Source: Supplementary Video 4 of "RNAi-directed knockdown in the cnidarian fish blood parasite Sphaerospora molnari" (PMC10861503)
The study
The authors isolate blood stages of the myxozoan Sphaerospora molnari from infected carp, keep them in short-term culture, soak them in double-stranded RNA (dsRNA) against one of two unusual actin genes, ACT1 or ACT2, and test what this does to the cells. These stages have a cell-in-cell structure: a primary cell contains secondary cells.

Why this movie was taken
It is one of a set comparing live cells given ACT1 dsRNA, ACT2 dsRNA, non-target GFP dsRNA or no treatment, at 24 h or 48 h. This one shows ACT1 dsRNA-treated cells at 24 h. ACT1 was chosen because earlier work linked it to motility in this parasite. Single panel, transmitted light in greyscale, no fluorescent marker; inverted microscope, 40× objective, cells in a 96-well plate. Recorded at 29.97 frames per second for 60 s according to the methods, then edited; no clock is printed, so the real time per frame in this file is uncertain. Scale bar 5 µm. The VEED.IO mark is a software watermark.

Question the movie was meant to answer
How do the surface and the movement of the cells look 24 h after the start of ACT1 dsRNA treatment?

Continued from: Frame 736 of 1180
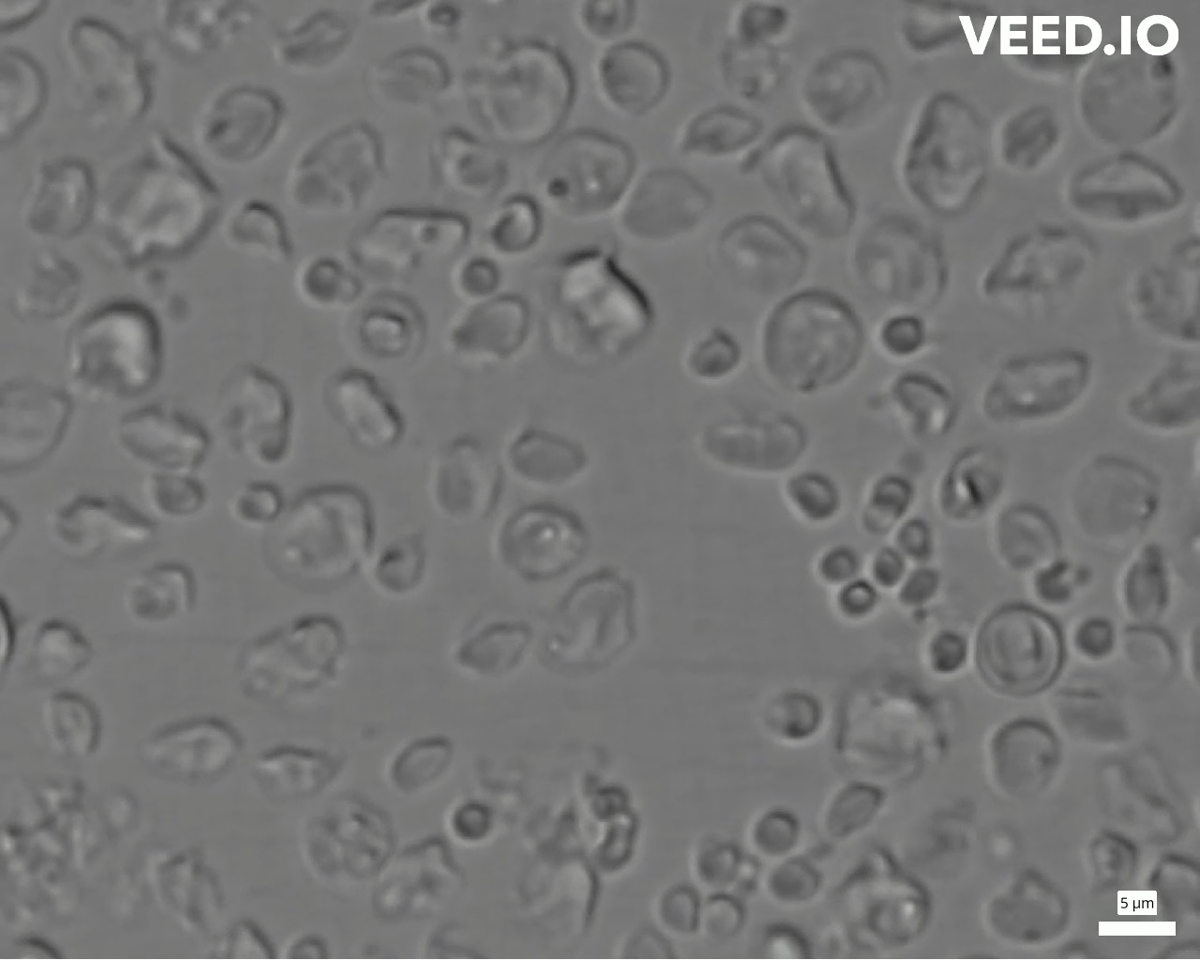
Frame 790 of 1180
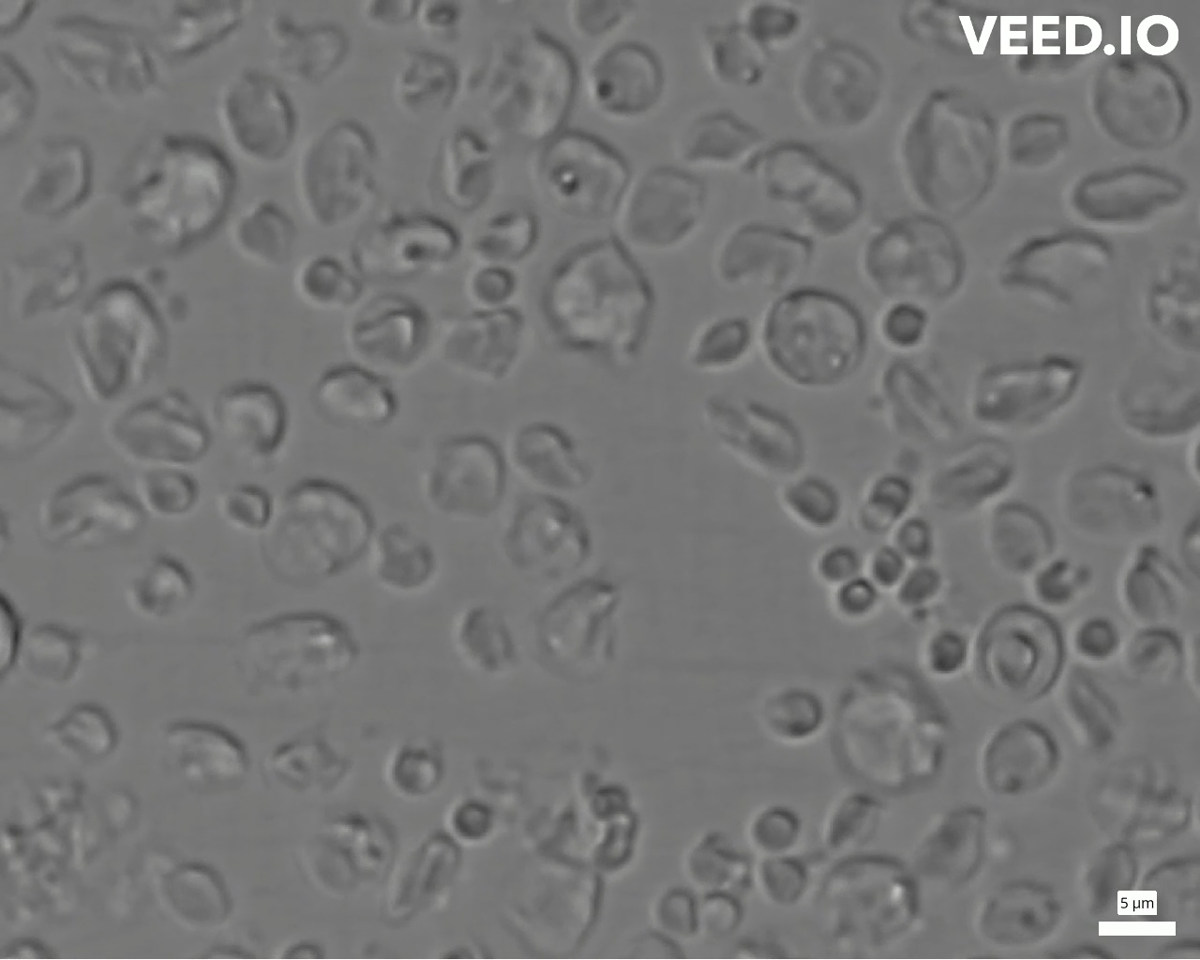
The blood stages can repeat a deformation at short notice, which suggests cycles of cortical contraction and relaxation. A slender cell in the upper group pinches into an hourglass, reopens to an oval, pinches again and partly widens, all without dividing. The small tailed cell withdraws its tail and rounds up, then turns angular. The large spiked cell stays compact with changing peaks for most of the interval, then opens late into a broad body with one remaining point. Renewed actin-based protrusion and cortical relaxation probably combine here, with turning adding to the changes.

In the smaller cell-in-cell stage, the inner ring shrinks to a dark spot, opens into a crescent and becomes a crease running to the cell edge. This favours a cupped or infolded surface, so I leaned too far toward a secondary cell there. The larger stage's inner body curves into a crescent, then becomes a closed oval within a slightly lengthened outline. The compact cluster stays inert, and ACT1 dsRNA-treated cells remain active.

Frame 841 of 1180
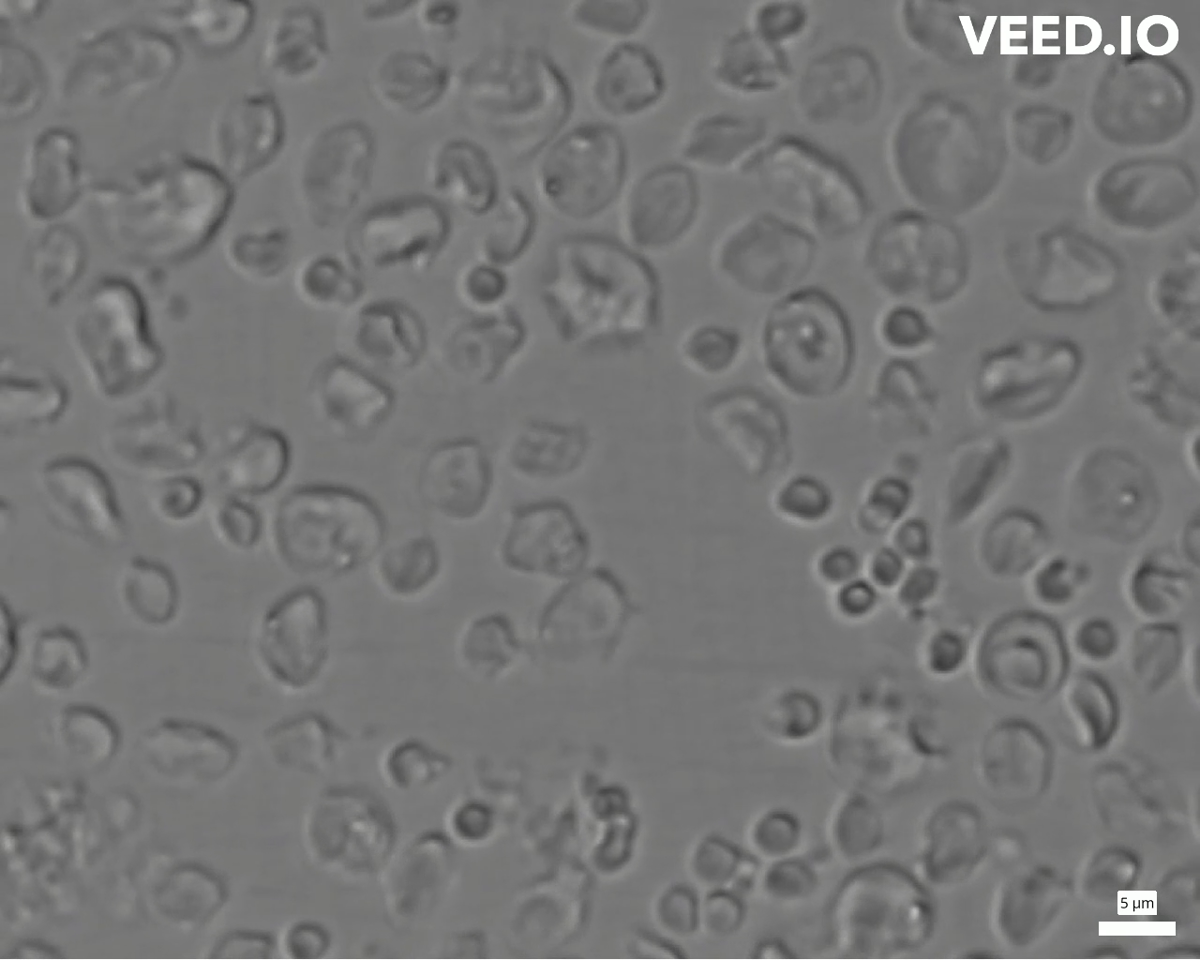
The blood stages can arrange several protrusions along one edge, suggesting that actin assembly is coordinated across a stretch of cortex. The large cell below the cell-in-cell stage goes from rounded to cornered, raises a crown of short spikes along one side while the rest stays smooth, then hollows beneath it and ends ragged. In the upper group, another large cell gathers its fringe into a tapering projection as its body lengthens, with the opposite edge still convex. The peaked cell hollows between two horns before putting out several points. Local actin-driven protrusion with contraction between spikes is probable.

An oval cell on the open side turns roughly a quarter-turn almost in place, so rotation does explain some outline changes. A thin arched cell buckles, then opens broadly.

In the smaller cell-in-cell stage, the inner crease closes into a ring and returns to a crease, so secondary cell and infolding remain unresolved. The compact cluster stays still; ACT1 dsRNA has not prevented organised spiking here.

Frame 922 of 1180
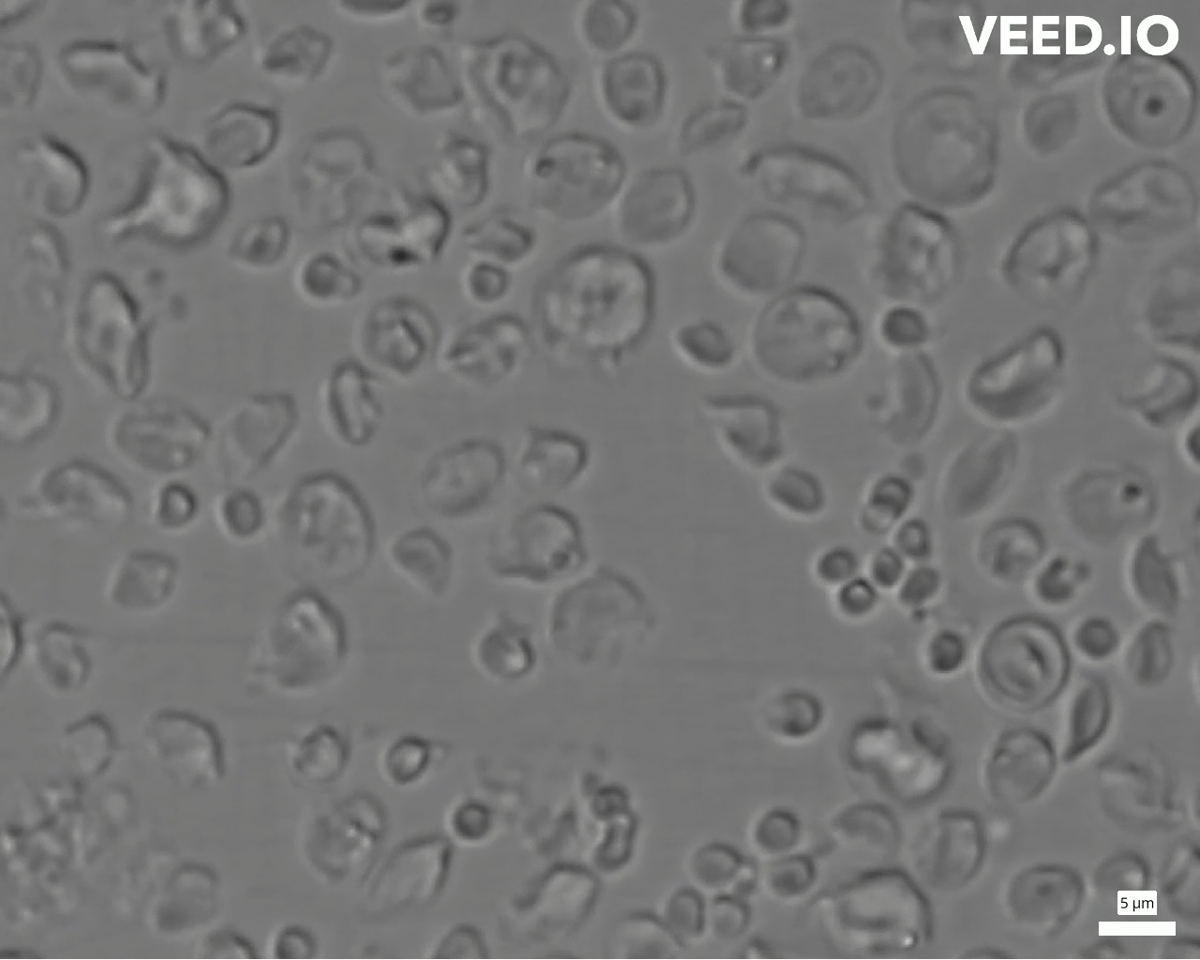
The blood stages can dissolve one set of projections and build another on the same cell, so the cortex seems to be reset between bouts. The large fringed cell in the upper group draws in its tapering projection and rounds into a nearly smooth disc, then hollows and roughens along one side. By the end it is cornered, with a broad arm and a separate short point. Retraction followed by fresh actin assembly and local contraction probably explains this.

The ragged cell below the larger cell-in-cell stage does not go through a smooth phase: it passes through changing angular domes with some spikes still on one side, and ends compact and two-lobed. Just above it, a bean-shaped cell sharpens to a point. A blocky cell beside the smaller stage narrows into a thin, bent form, by folding or turning edge-on.

The larger stage's inner body goes from cupped to lens-shaped beneath a nearly constant outline, consistent with a turning or deforming secondary cell or with tumbling of the whole cell. The smaller stage's crease opens into an angular inner profile, still ambiguous. The compact cluster stays inert, and protrusion persists under ACT1 dsRNA.

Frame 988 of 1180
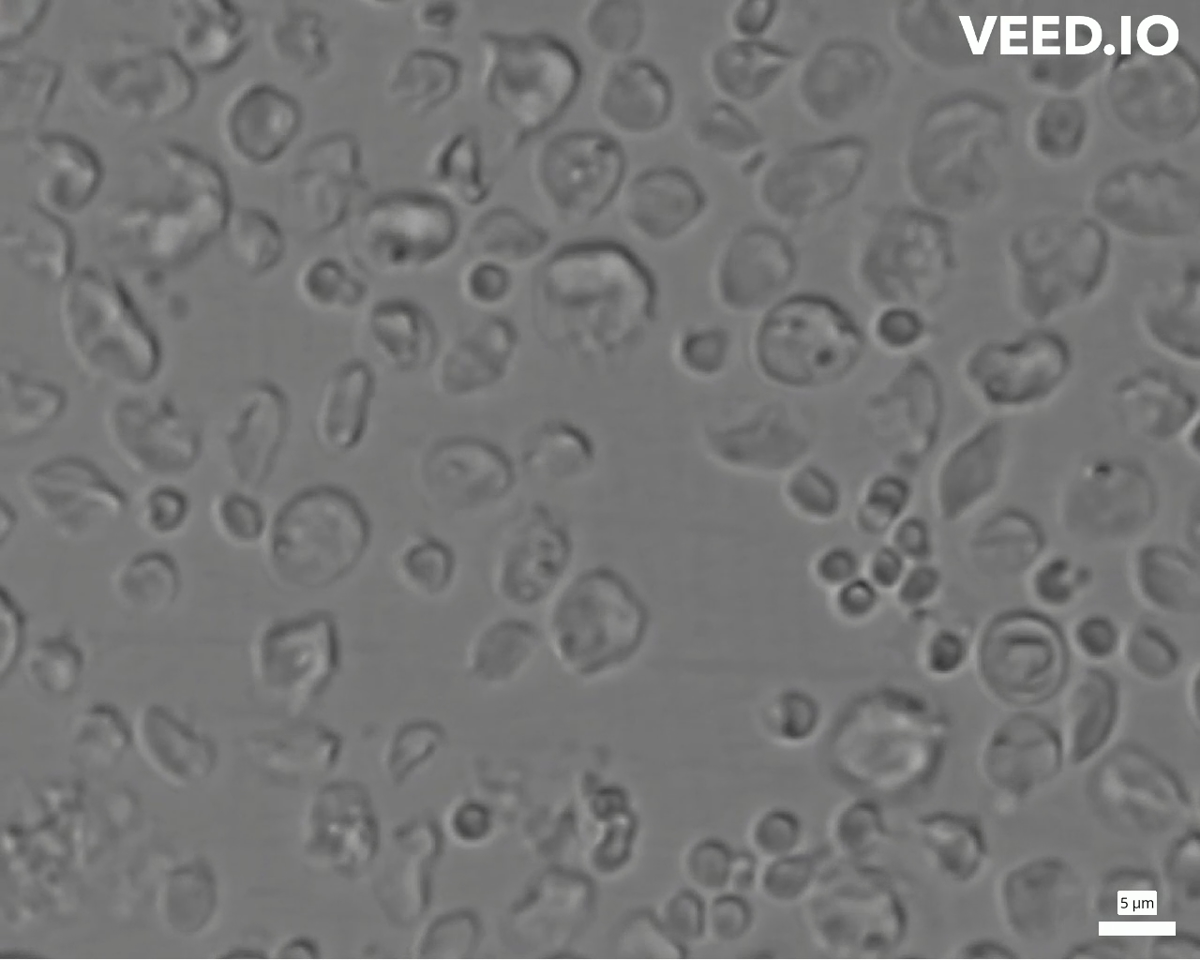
The blood stages can keep one active side while the projections on it turn over, so polarity outlasts any single protrusion. The large cell in the upper group replaces its broad arm and separate point with two prongs, then a changing ragged margin, and ends arched, while its opposite edge stays convex. My idea that the cortex resets between bouts is therefore not general: actin may keep assembling in one region without the cell rounding up first.

Other cells do round up. The two-lobed cell below the larger cell-in-cell stage opens early into a broad disc and largely holds it, and a folded cell in the upper group fills out to a smooth oval. Cortical tension probably restores rounded shapes once local contraction relaxes. A small cell narrows to a teardrop, curls, then broadens, by bending or turning.

In the larger cell-in-cell stage, the inner lens becomes an arch and then a flattened, lens-like body again, within a steady outline. The compact cluster stays inert, and remodelling continues under ACT1 dsRNA.

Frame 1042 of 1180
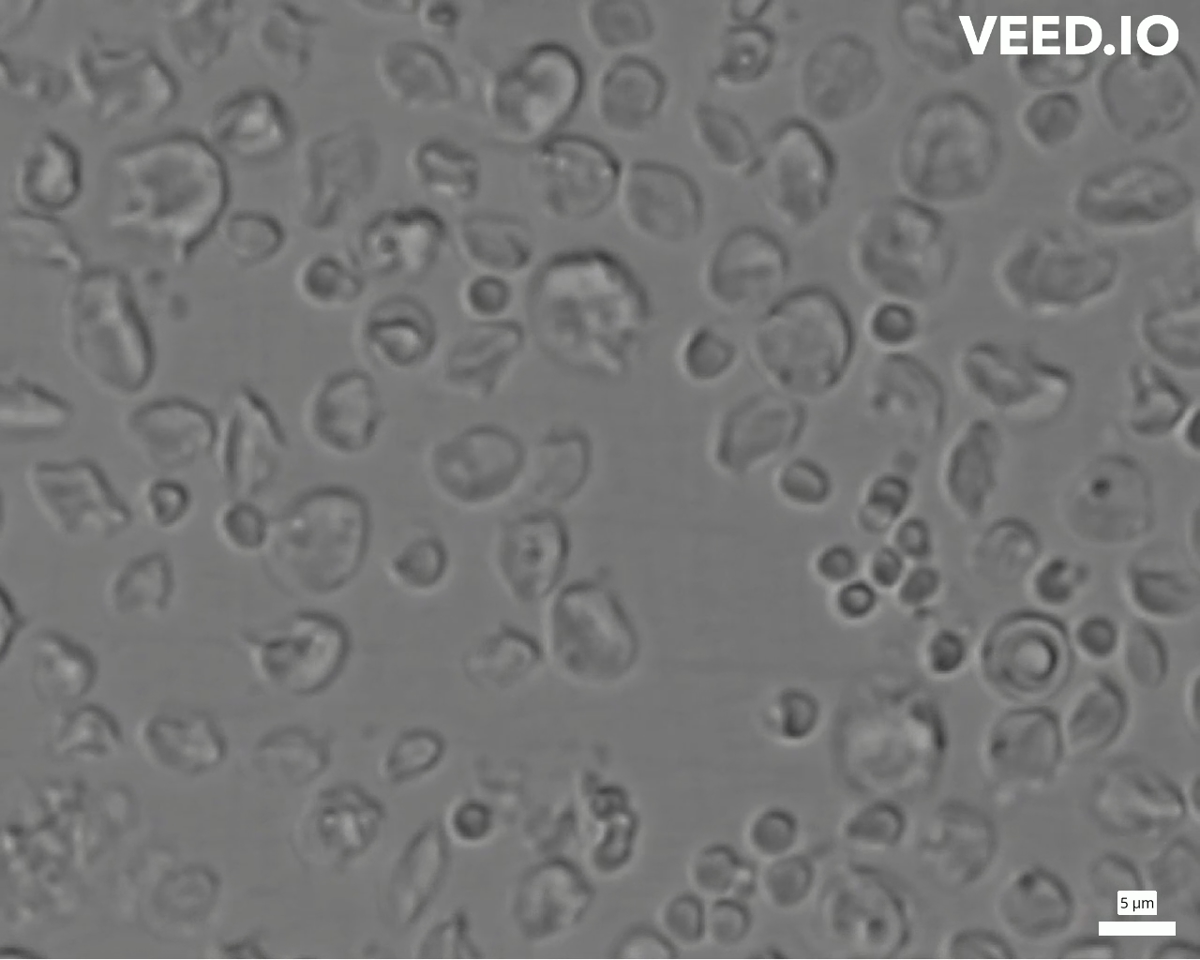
The blood stages keep fringes tied to one side of the cell while adding separate spikes elsewhere, which supports local rather than whole-cell control of protrusion. The large cell in the upper group briefly compacts, then spreads again with its convex edge preserved and a toothed margin on the same opposite side; late on, a short spike also appears at one end of the convex edge. Another large cell nearby goes from fringed to nearly smooth and back to ragged, with the new fringe on its former active side. That stretch of cortex may stay primed for actin assembly, although earlier work found no leading edge in these cells, with folds arising on any side (PMC5159882).

A boxy cell rounds into an oval, then draws a point out of one side. A slender rod widens, narrows again and then broadens late into an oval, as a flattened body turning between edge and face would.

In the larger cell-in-cell stage, the inner body passes from lens-shaped to a clear ring. The outline is not quite steady: it briefly stretches toward one side, where small dark bodies appear at the rim. Turning of the whole cell or of the secondary cell, with some deformation, would fit. The compact cluster stays inert, and spiking persists under ACT1 dsRNA.

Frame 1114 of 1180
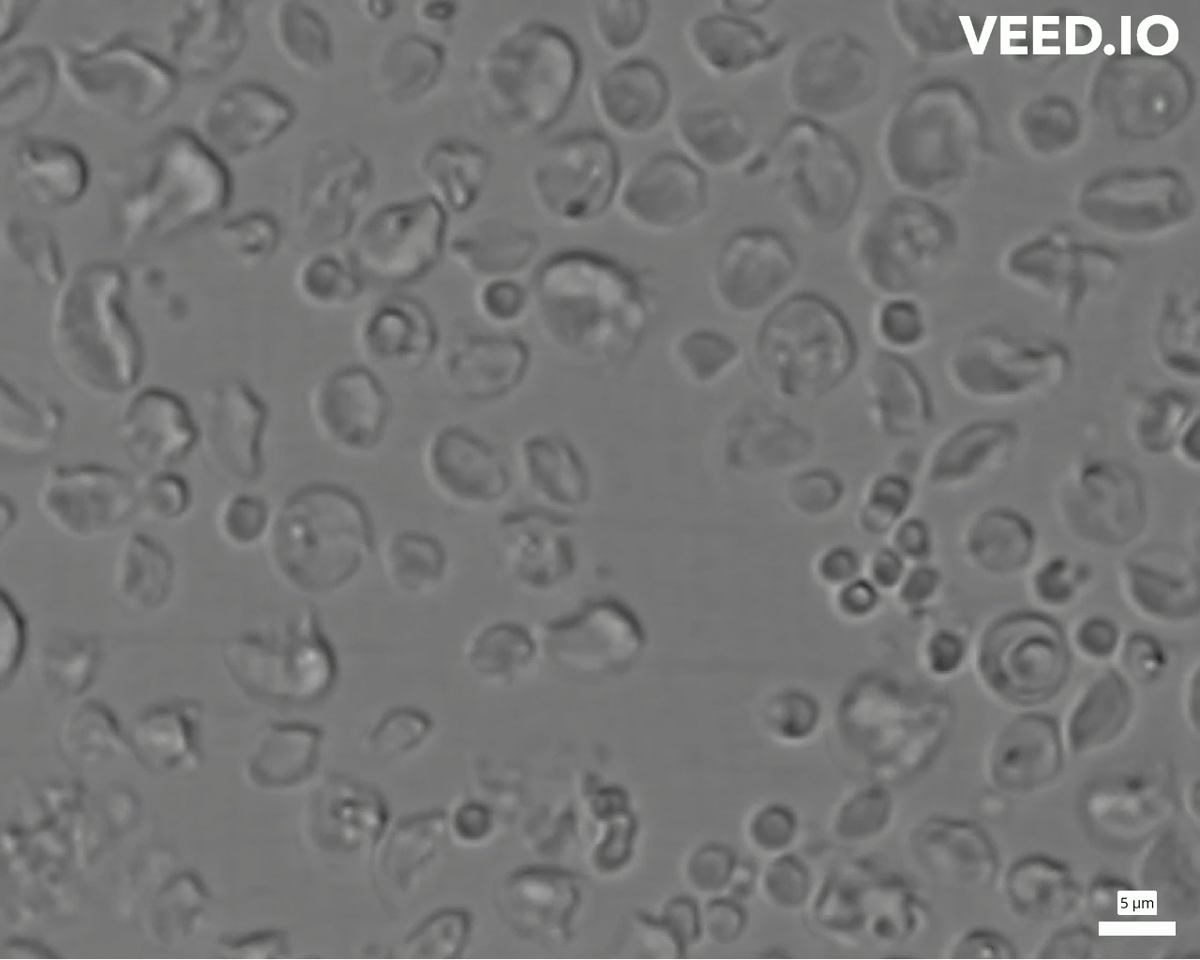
The blood stages can hold one deformation while neighbours keep changing, so some folds outlast the usual cycle. An elongated cell on the open side of the upper group first roughens along one edge, then smooths that edge as the opposite side caves in. It keeps the resulting kidney shape for about 36 frames to the end of the interval, roughly 1.2 s at the capture rate, against the 0.5–1 s reported for ordinary folds (PMC5159882). Maintained contraction or a stable fold is probable.

The large fringed cell above it compacts into an arch, reopens and ends with its active side drawn into a taper. Its formerly convex edge is now cornered, so I overstated how well that quiet side is preserved. Nearby, a ragged, lobed cell fills out into a broad oval with one point, whereas an oval on the far side ends cross-shaped with several arms, probably by actin-driven protrusion with contraction between them.

In the smaller cell-in-cell stage, the inner feature goes from cup to small ring, then angular and back to a ring, still ambiguous. The compact cluster stays inert; vigorous remodelling continues under ACT1 dsRNA.

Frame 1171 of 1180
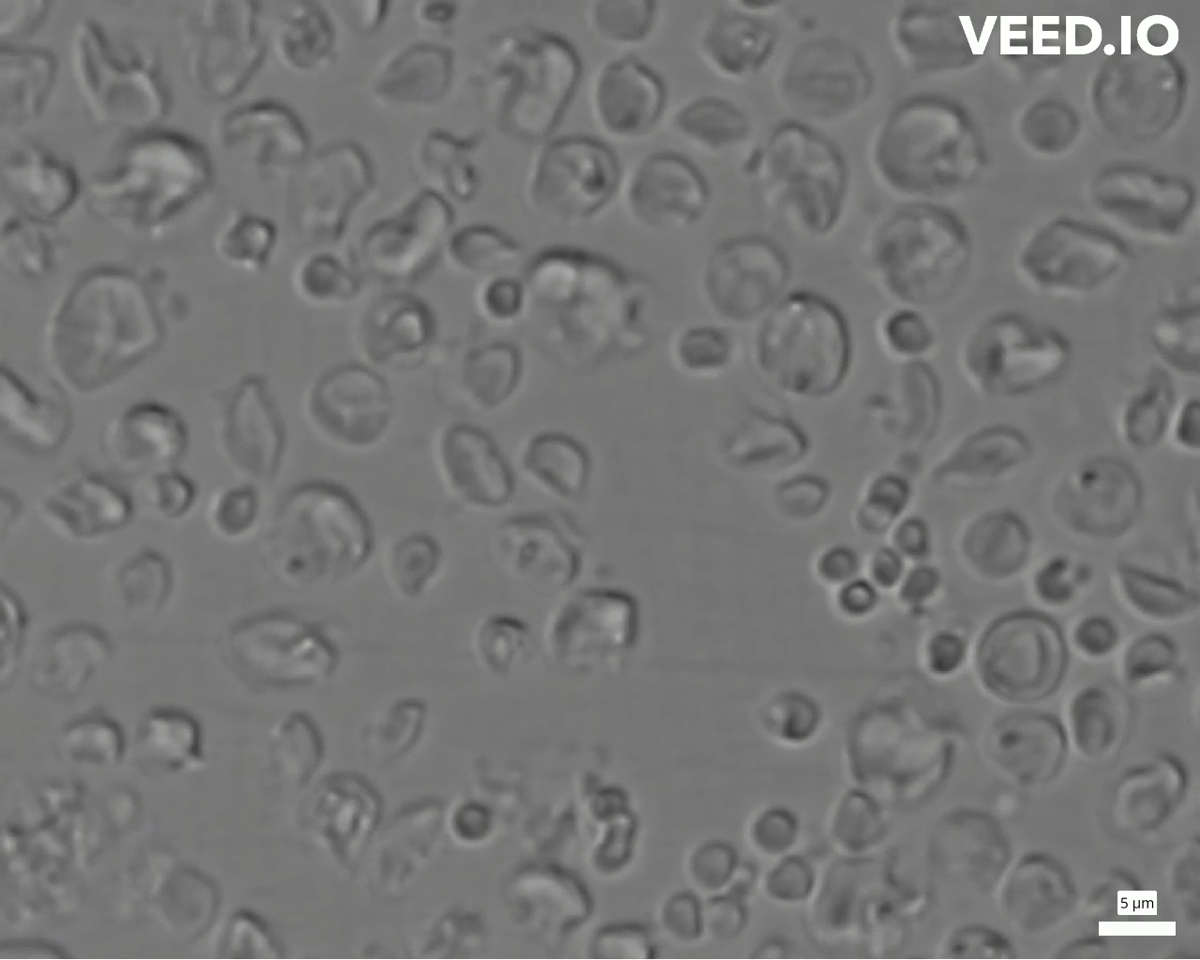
The blood stages release even sustained folds and multi-armed shapes, so these too are reversible working states of the cortex. The kidney-shaped cell opens early into a broad oval and stays broad, probably as local contraction relaxes. The cross-shaped cell loses its arms more gradually, passing through angular, fringed forms to a smooth block. The large fringed cell above the former kidney regains its convex edge and ends arched and ragged on the opposite side, so its corner was temporary and its active side recurs.

Elsewhere, a small oval sharpens into a triangle, carries a brief point, then ends domed; actin-based protrusion or tilting could both contribute. In the smaller cell-in-cell stage, the inner ring becomes a crease, then an angular body and an off-centre ring, leaving its identity unresolved. The compact cluster stays inert. Near the movie's end, ACT1 dsRNA-treated cells still remodel vigorously with little net travel, but this cannot establish knockdown efficiency or exclude a subtler motility defect without controls.

